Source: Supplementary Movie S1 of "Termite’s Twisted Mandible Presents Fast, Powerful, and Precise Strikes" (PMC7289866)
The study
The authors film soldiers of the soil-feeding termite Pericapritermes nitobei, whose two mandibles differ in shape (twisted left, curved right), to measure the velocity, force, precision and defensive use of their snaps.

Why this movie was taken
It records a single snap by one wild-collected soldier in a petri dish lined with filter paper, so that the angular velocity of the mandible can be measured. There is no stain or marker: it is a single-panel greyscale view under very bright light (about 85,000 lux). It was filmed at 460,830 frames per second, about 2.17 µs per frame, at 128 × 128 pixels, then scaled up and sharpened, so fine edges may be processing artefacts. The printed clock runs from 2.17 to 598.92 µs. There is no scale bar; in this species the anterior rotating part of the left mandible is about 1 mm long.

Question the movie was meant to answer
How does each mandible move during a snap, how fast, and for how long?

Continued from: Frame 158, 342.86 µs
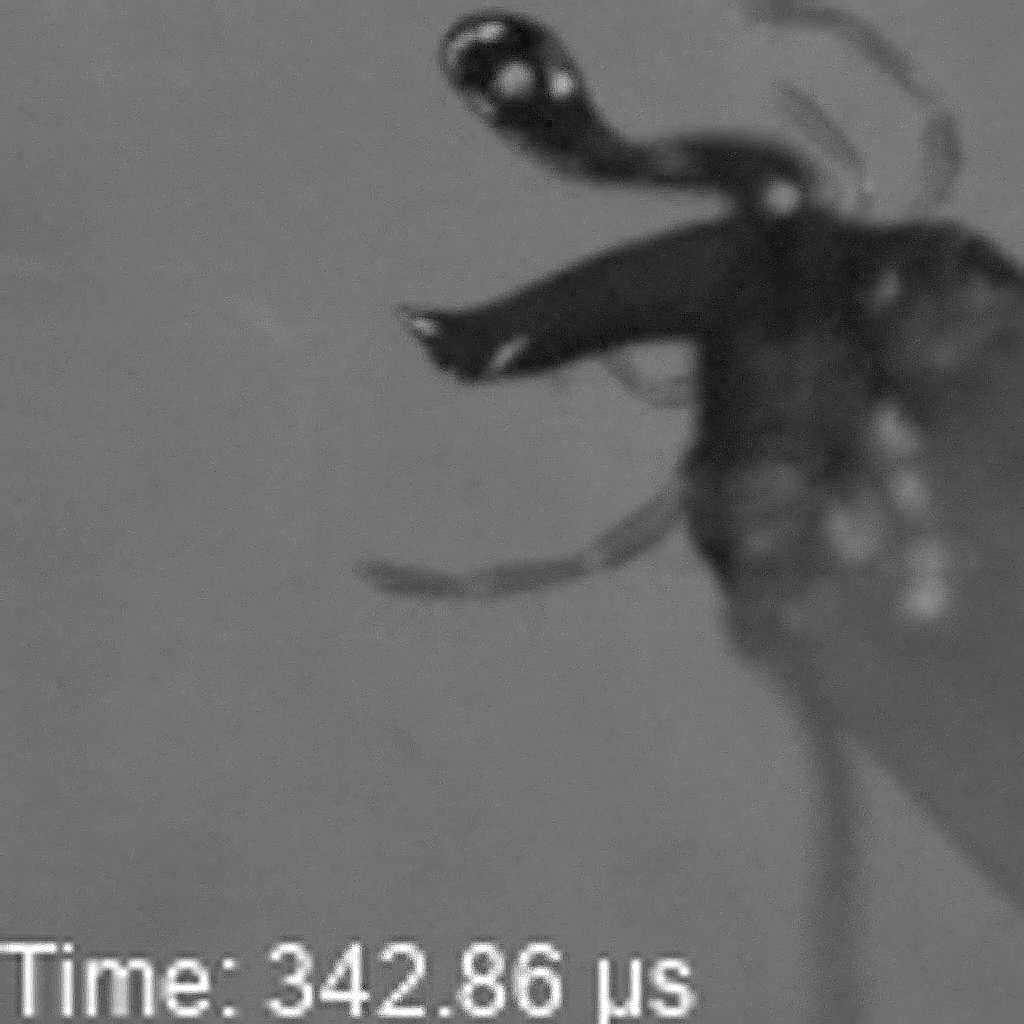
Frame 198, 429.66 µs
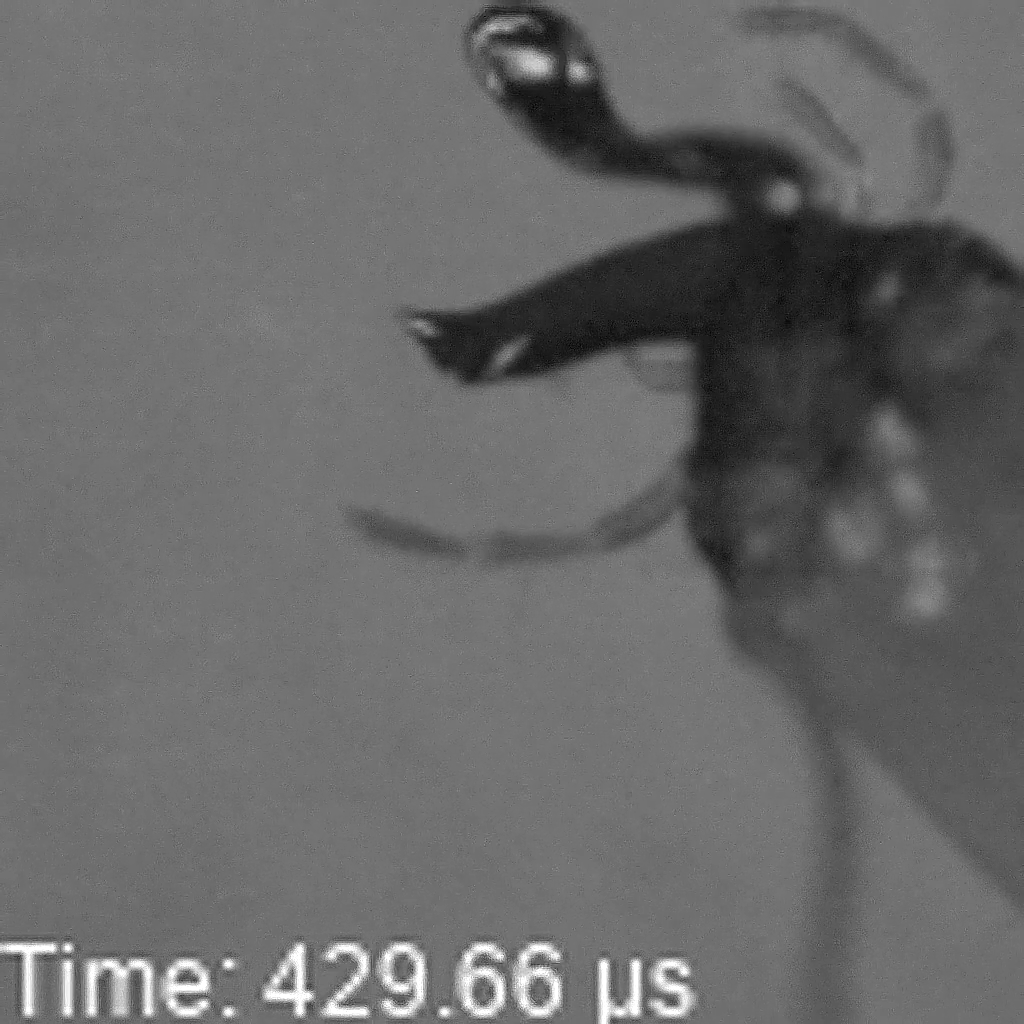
The striker passes the end of its second burst and enters another lull, with no sign of new drive. Its shaft reaches an outward limit near 356 µs, an inward limit near 378 µs and a smaller outward limit near 397 µs, turning about 14° and then 10°. From about 414 µs it holds almost steady, while its rounded end still tips and turns, so the two vibrations are again nearly cancelling at the shaft.

This lull arrives roughly 160 µs after the last, as beating between periods of about 47 and 36.5 µs predicts. Stillness here therefore does not mean the energy has gone. Fitted as two vibrations, each loses about 15-20% of its amplitude per cycle, so roughly a tenth of the energy at 160 µs probably remains. That steady loss fits passive cuticle damped by internal friction, its hinge and air.

The notched mandible moves by no more than about 1°. The antenna on its side sweeps steadily toward it, at perhaps 2 m/s at the tip if the striker's front part is 1 mm long, while the probable palp retracts. Both still look like passive motion.

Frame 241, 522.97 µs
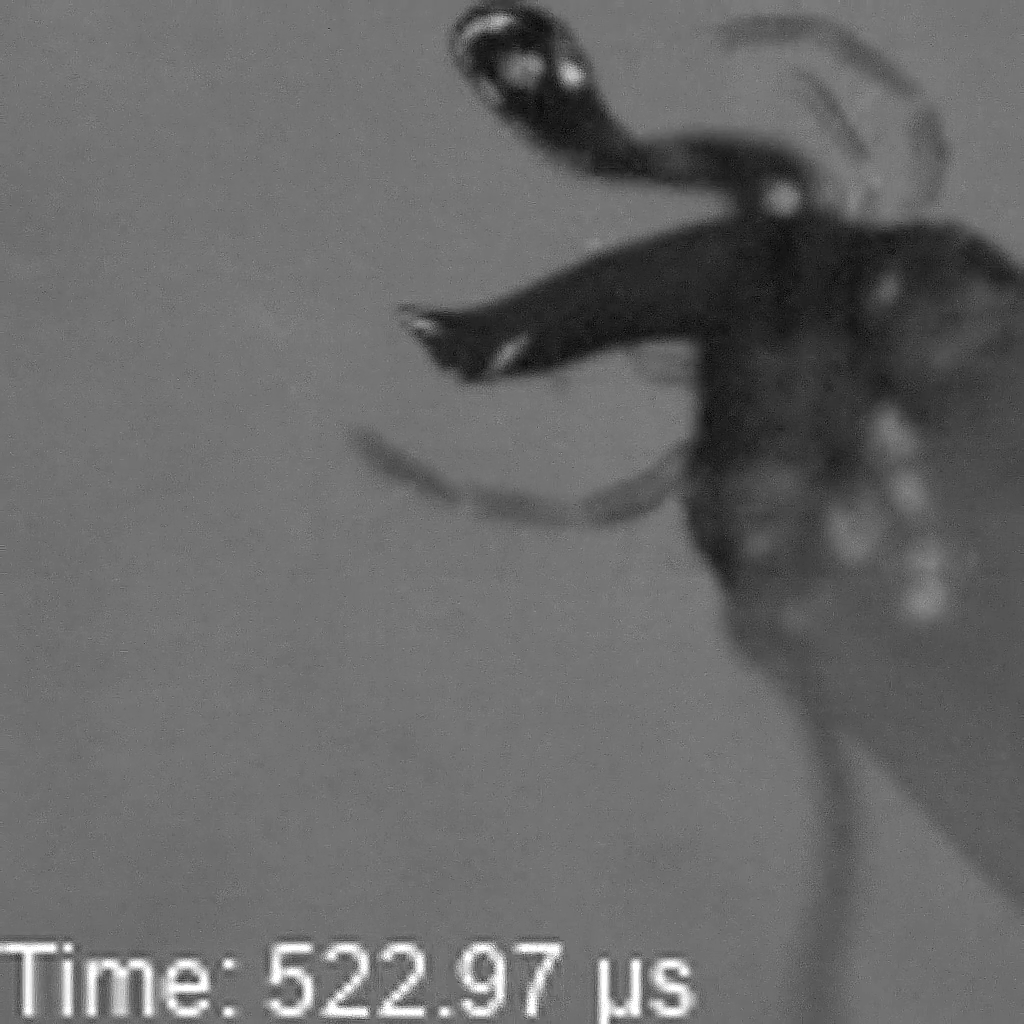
The striker's ringing revives a third time, but weakly, as its cuticle settles toward its unloaded shape with no sign of muscle drive. The lull lasts until about 440 µs. The shaft then reaches outward limits near 458 and 499 µs and inward limits near 477 and 519 µs, turning only about 7-9° each time, roughly half the swing of the 295-400 µs burst.

Like limits within the burst are about 41 µs apart, between the two underlying periods of about 47 and 36.5 µs, as expected when both vibrations are running together. A twisted blade that bends and twists at different frequencies would give this pattern, and the shrinking bursts show both fading together.

The notched mandible is now nearly still. The antenna on its side keeps sweeping inward at roughly 2 m/s, while the probable palp behind that mandible retracts further. The antenna and slender appendage on the striker's side also drift slightly. Movement on both sides fits a kick from the rocking head, though it does not exclude jaw contact or moving air.

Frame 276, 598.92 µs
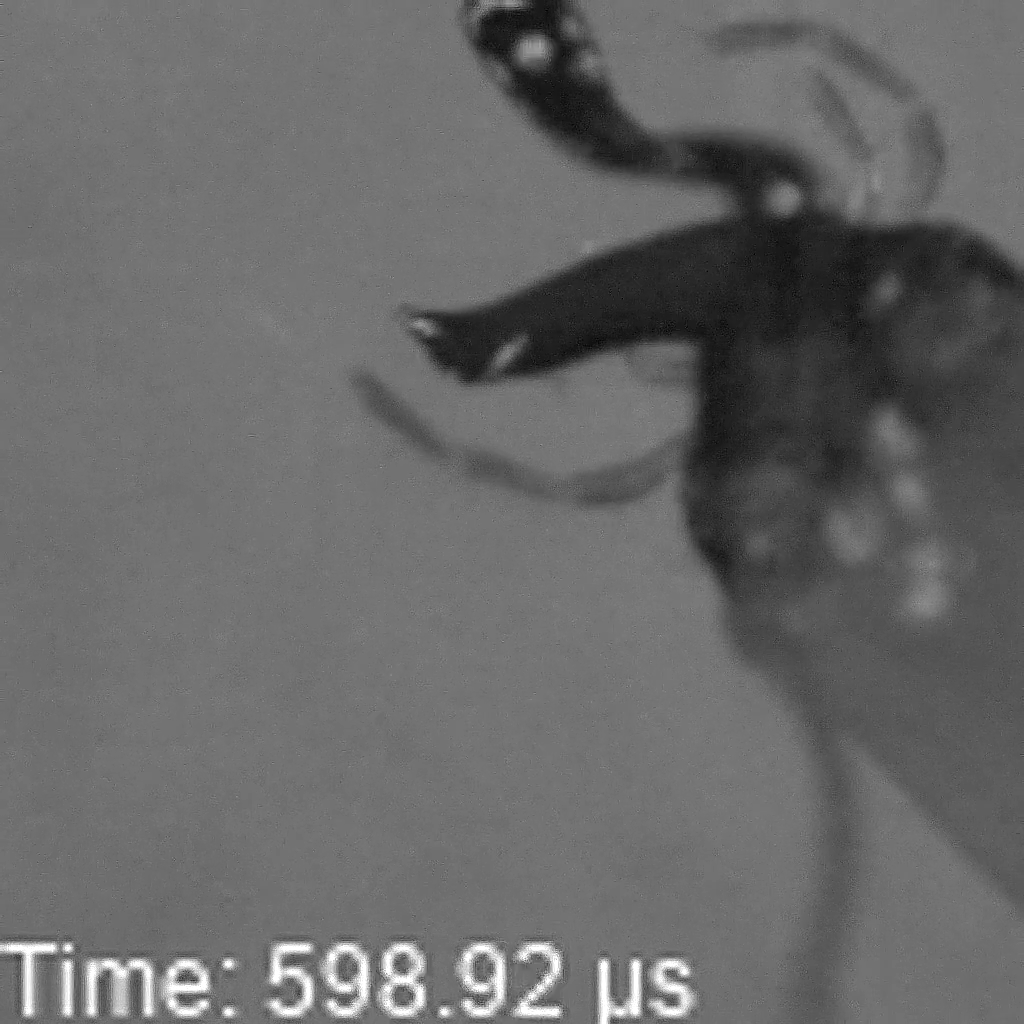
The striker makes its last clear swing and falls into a fourth lull, its cuticle shedding the remaining elastic energy and settling well past its partner. The shaft reaches an outward limit near 538 µs and an inward limit near 558 µs, turning 7° and then 5°, drifts outward a little, and from about 571 µs stays within a degree. This lull again follows the last by roughly 160 µs, so part of the stillness is probably the two vibrations cancelling. Their steady fading still leaves only a few percent of the energy present at 160 µs.

The notched mandible stays still, while its neighbouring antenna sweeps on at roughly 2 m/s. The probable palp has nearly stopped retracting, as its small motion dies out.

The movie thus supports a one-sided snap: the striker crosses in about 20 µs at just over 10⁵ rad/s, then rings passively, while its partner is thrown back about 8° at release, overshoots with the recoiling head, and rocks a little before settling. Recocking would need muscle and lies beyond this record.

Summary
The soldier stores energy in bent, stiff cuticle. In asymmetric snappers the curved part of the left mandible acts as the spring when the jaws are pressed together (PMC9836540); this movie shows only release. At 2.17 µs the jaws are crossed and still. By about 6.5 µs the round-tipped mandible begins to slip free, probably the twisted left one, and by 13 µs it is clear of its partner. It passes right angles to the notched mandible, reaches its outward limit near 26-28 µs, then rebounds to overlap that mandible's edge at 45-50 µs. The notched brace is thrown about 8° the other way by 13 µs, reaches 12-15° near 28 µs as the front of the head lurches, then returns partway and rocks a few degrees opposite to the striker, less and less.

The striker rings passively to the end, in bursts: its shaft swings widely at about 130-235, 295-400 and 455-560 µs, with lulls near 100, 265, 425 and after 570 µs. Two damped vibrations, with periods of about 46.5 and 36 µs (22 and 28 kHz), reproduce this to about 1°, while one does not. Each loses roughly 15-18% of its amplitude per cycle, so successive bursts roughly halve.

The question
The movie answers it partly. It clearly shows one mandible making the strike while the other turns about a tenth as far (2.17-34.72 µs). The forward swing lasts about 20 µs, fastest from roughly 11 to 20 µs. I estimate about 1.2 × 10⁵ rad/s at peak, or 100-130 m/s if the rotating part is 1 mm long; the authors' legend for Movie S1 gives 132.4 m/s and a 21.7 µs snap. For comparison, *Termes* soldiers reach 67 m/s in under 25 µs (PMC6304126). My speeds are less secure because the tip leaves view from 17.36 µs, the pivot position is my choice, twisting out of plane is hidden, and there is no scale bar. Left and right are inferred from shape and motion, not from visible hinges. One snap also says nothing about variation among soldiers, and loading is not recorded.

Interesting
First, the striker's vibration weakens and revives, with lulls about 160 µs apart. The rounded end keeps rolling while the shaft is quiet, so bending and twisting probably ring at different frequencies and beat. In Movie S2 another soldier's forward snap and both ringing periods (about 92 and 71 µs on its clock) are each about twice as long. This suggests that the same stiffness and mass set both strike and ringing. I am confident of two frequencies, only moderately of which motion each one is. Two-camera filming or laser vibrometry on isolated mandibles would separate them.

Second, the notched mandible settles some 8-10° from its cocked position (2.17 versus 598.92 µs). It may store some of the energy instead of being a rigid brace. I am moderately sure it was loaded, less sure it bends, since its base may rotate. Strain mapping during slow loading, with stiffness tests of each mandible, could tell.

Third, the head recoils from its own weapon: its front lurches and rocks in step with the striker. The antenna beside the notched mandible starts to move with the first lurch (about 22 µs), is pushed further during the second (about 61-80 µs), then uncurls and later sweeps inward for hundreds of microseconds. Head recoil is the likeliest kick, but air or jaw contact could add. Snaps by soldiers with the head fixed, and in reduced air pressure, could separate these.

